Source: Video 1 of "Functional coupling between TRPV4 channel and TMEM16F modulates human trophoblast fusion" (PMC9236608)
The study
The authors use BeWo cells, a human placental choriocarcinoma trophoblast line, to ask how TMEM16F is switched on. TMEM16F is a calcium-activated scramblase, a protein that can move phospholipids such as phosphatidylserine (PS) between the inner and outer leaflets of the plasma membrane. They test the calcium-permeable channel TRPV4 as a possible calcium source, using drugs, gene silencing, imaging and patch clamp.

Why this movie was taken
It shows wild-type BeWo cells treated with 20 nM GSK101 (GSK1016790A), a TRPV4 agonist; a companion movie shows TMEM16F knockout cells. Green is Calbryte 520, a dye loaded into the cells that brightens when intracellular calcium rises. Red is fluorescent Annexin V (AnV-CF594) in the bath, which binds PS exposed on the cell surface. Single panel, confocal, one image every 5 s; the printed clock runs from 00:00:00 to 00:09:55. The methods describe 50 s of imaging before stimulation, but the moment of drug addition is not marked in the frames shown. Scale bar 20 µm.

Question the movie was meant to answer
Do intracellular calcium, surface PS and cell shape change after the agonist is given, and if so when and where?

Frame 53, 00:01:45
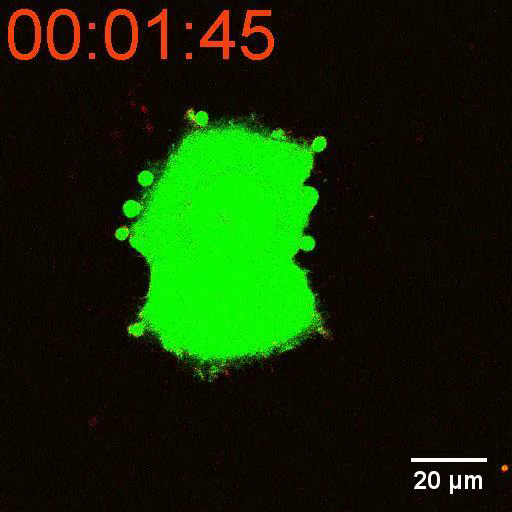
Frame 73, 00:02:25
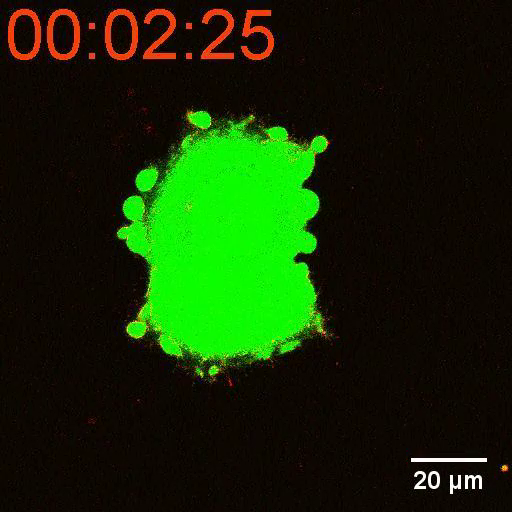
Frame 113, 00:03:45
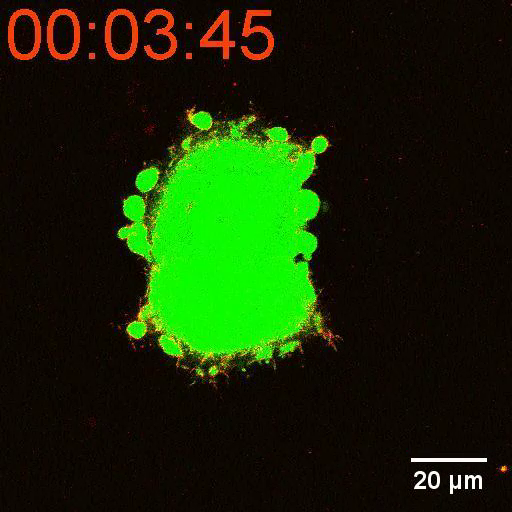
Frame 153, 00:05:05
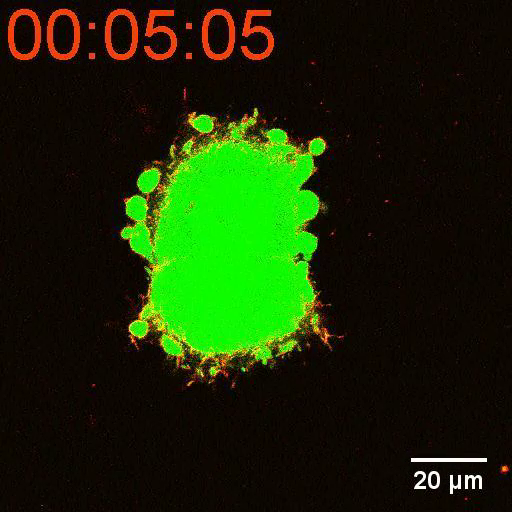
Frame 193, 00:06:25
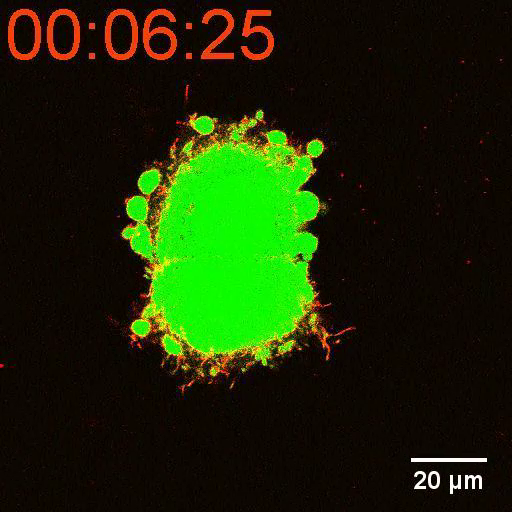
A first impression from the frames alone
PS appears first on thin processes and corner blebs, and the large flank blebs lag by about two minutes. Seen: Annexin V marks corners and processes by about 00:01:15-00:01:25, while flank bleb rims are nearly bare at 00:02:25, partly labelled at 00:03:45 and almost fully outlined by 00:06:25. The flank blebs are filled with saturated Calbryte and exposed to the bath, so neither low calcium nor hindered probe access readily explains the lag. Inference: membrane newly drawn into flank blebs may have few TMEM16F molecules or little PS, different PIP2, or PS arriving only by lateral diffusion through the neck. Folded membrane at margins could exaggerate the contrast.

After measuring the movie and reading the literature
Corner blebs show phosphatidylserine before large side blebs
In one field of two calcium-flooded placental cells, four blebs at cell corners were labelled for the lipid phosphatidylserine before five large side blebs, typically by over a minute and a half, but why is untested, and one of two unblebbed cell edges was just as late as the side blebs.

What cannot be tested comes first. There is one blebbing field of two cells, no membrane dye, no tagged TMEM16F, and calcium is saturated after 1:05. The order of labelling can be measured; its cause cannot.

The order is real in this field. A saturated green edge makes a false red line, about 30 units before any label and in the one knockout cell. With this removed, four corner blebs read 32-61 at 1:45 and four flank blebs 5-17; at 2:25, four read 49-94 and five 15-39. Corners reach a net 50 at 115-140 s, flanks at 170-330 s. Lower-quartile rim values keep the early lead.

Several measurements soften it. Timed to half of each bleb's own final value, the classes overlap (145-235 v 225-285 s). Lt and its neighbour L3 are equal by 3:45, and the top bleb is intermediate. Not all processes lead: at 1:25 four corner tips exceed flank sites, but the lower-right and bottom processes do not.

The first reader's reading, that flank membrane lacks scramblase or PS, is not required. Three of five flank blebs later rise as fast as corner blebs, and one of two smooth unblebbed margins is as late as the flank blebs. Yet the other margin is earlier, both margins are on the lower cell while all flank blebs are on the upper, and two flank blebs stay slow and dim. I favour early scrambling at corners, inherited by their blebs, at about 45%. Denser membrane at corners remains a strong rival at about 30%: near size-matched blebs differ at 2:25 (LL 94, L3 39), but no membrane dye settles it. Growth may widen the early gap; no consistent base-to-tip front supports slow neck entry. Calcium led at two of four corners in the one usable frame, but was also high at flank R2, so it does not explain the order.

The three other movies contain no comparable blebs. The source reports local PS at 0.2 nM in 7 of 18 wild-type and 0 of 21 knockout cells, illustrated on a process, and its Fig. 2A shows this same field with dim flank rims at 3 min, uncommented. Author response image 4 and several supplements were not opened because calls ran out. What remains new against the opened papers is a lag between two bleb classes, 5 v 4 blebs in one field, not found in seven searches. A closely titled paper on filopodia and retraction fibres could not be opened.

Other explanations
1. Membrane density, about 30%: folded or finger-like membrane gives corners more Annexin per pixel. For: no membrane dye, fringe brightest; LL and Lt end brightest (170, 164). Against: both classes are round single outlines; near size-matched blebs still differ at 2:25 (LL radius 9.2 px, net 94; L3 9.5 px, net 39); left-flank finals (142-145) nearly equal UR and UL (148, 150), so one fixed ratio does not fit. 
2. Flank-bleb deficiency (few TMEM16F, little PS, altered PIP2), about 15%. For: 2 of 5 (R1, R2) slow and low. Against: 1 of 2 unblebbed margins equally late; 3 of 5 flank blebs rise at corner-like slopes. 
3. Growth dilution or bleb age, together about 8%. L1 radius 7.2 to 10.5 px from 1:45 to 2:25 (about twofold area), UR 7.2 to 8.2; growth nearly stops at 2:25 while the gap persists. Small flank buds are already visible at 1:25, but birth times were not measured. 
4. Slow entry through the neck, about 2%. For: L1 sides exceed tip at 3:05-3:45 (85 v 65, 110 v 74). Against: L2 is reversed at 3:45 (95 v 119), no consistent front; lipid diffusion across 2-3 um should take seconds through an open neck (established estimate). 
5. Red-green edge artefact: real and explains the faint red rims on flank blebs at 1:45, but not the higher corner rims. Low calcium in flank blebs is neither seen nor excluded, because green is saturated.

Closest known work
Nearest opened: PMC9236608 (source; read by keyword and figures). Same: this very field, and PS local to a membrane process at low agonist. Left as new: only the measured lag of 5 flank blebs behind 4 corner blebs at 20 nM. 
PMC6345885 (opened by keyword): TMEM16F drives membrane expansion with scrambling and ectosome shedding in Jurkat cells; no local order in passages returned. 
PMC8371123 (opened by keyword): TMEM16F and dynamin control membrane reservoirs; notes slower binding of Annexin V than a K7 probe; no bleb comparison in passages returned. 
PMC7312528 (opened by keyword): P2X7-evoked blebbing with PS exposure; no bleb classes in passages returned. 
PMC13236760 (opened by keyword): PS puncta after electric pulses, not mediated by blebbing. 
PMC9827038 (not openable; title seen): curvature and PS localise coagulation proteins to filopodia and retraction fibres of endothelial cells. Possibly closest in kind; content unchecked.

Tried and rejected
Raw red rims as PS: rejected, false red edge measured. Slower slope as the general cause: rejected for L1-L3, kept for R1 and R2. Base-to-tip spreading: inconsistent. Corner calcium lead: 2 of 4 corners, also high at flank R2, one frame, motion-sensitive. Half-own-final timing: classes overlap. All thin processes leading: 4 of 6 regions at 1:25. Replication: no blebs in Videos 2-4. Seven literature searches gave no report of this bleb comparison. Not done: blinded bleb classing, bleb birth times, an upper-cell smooth margin.

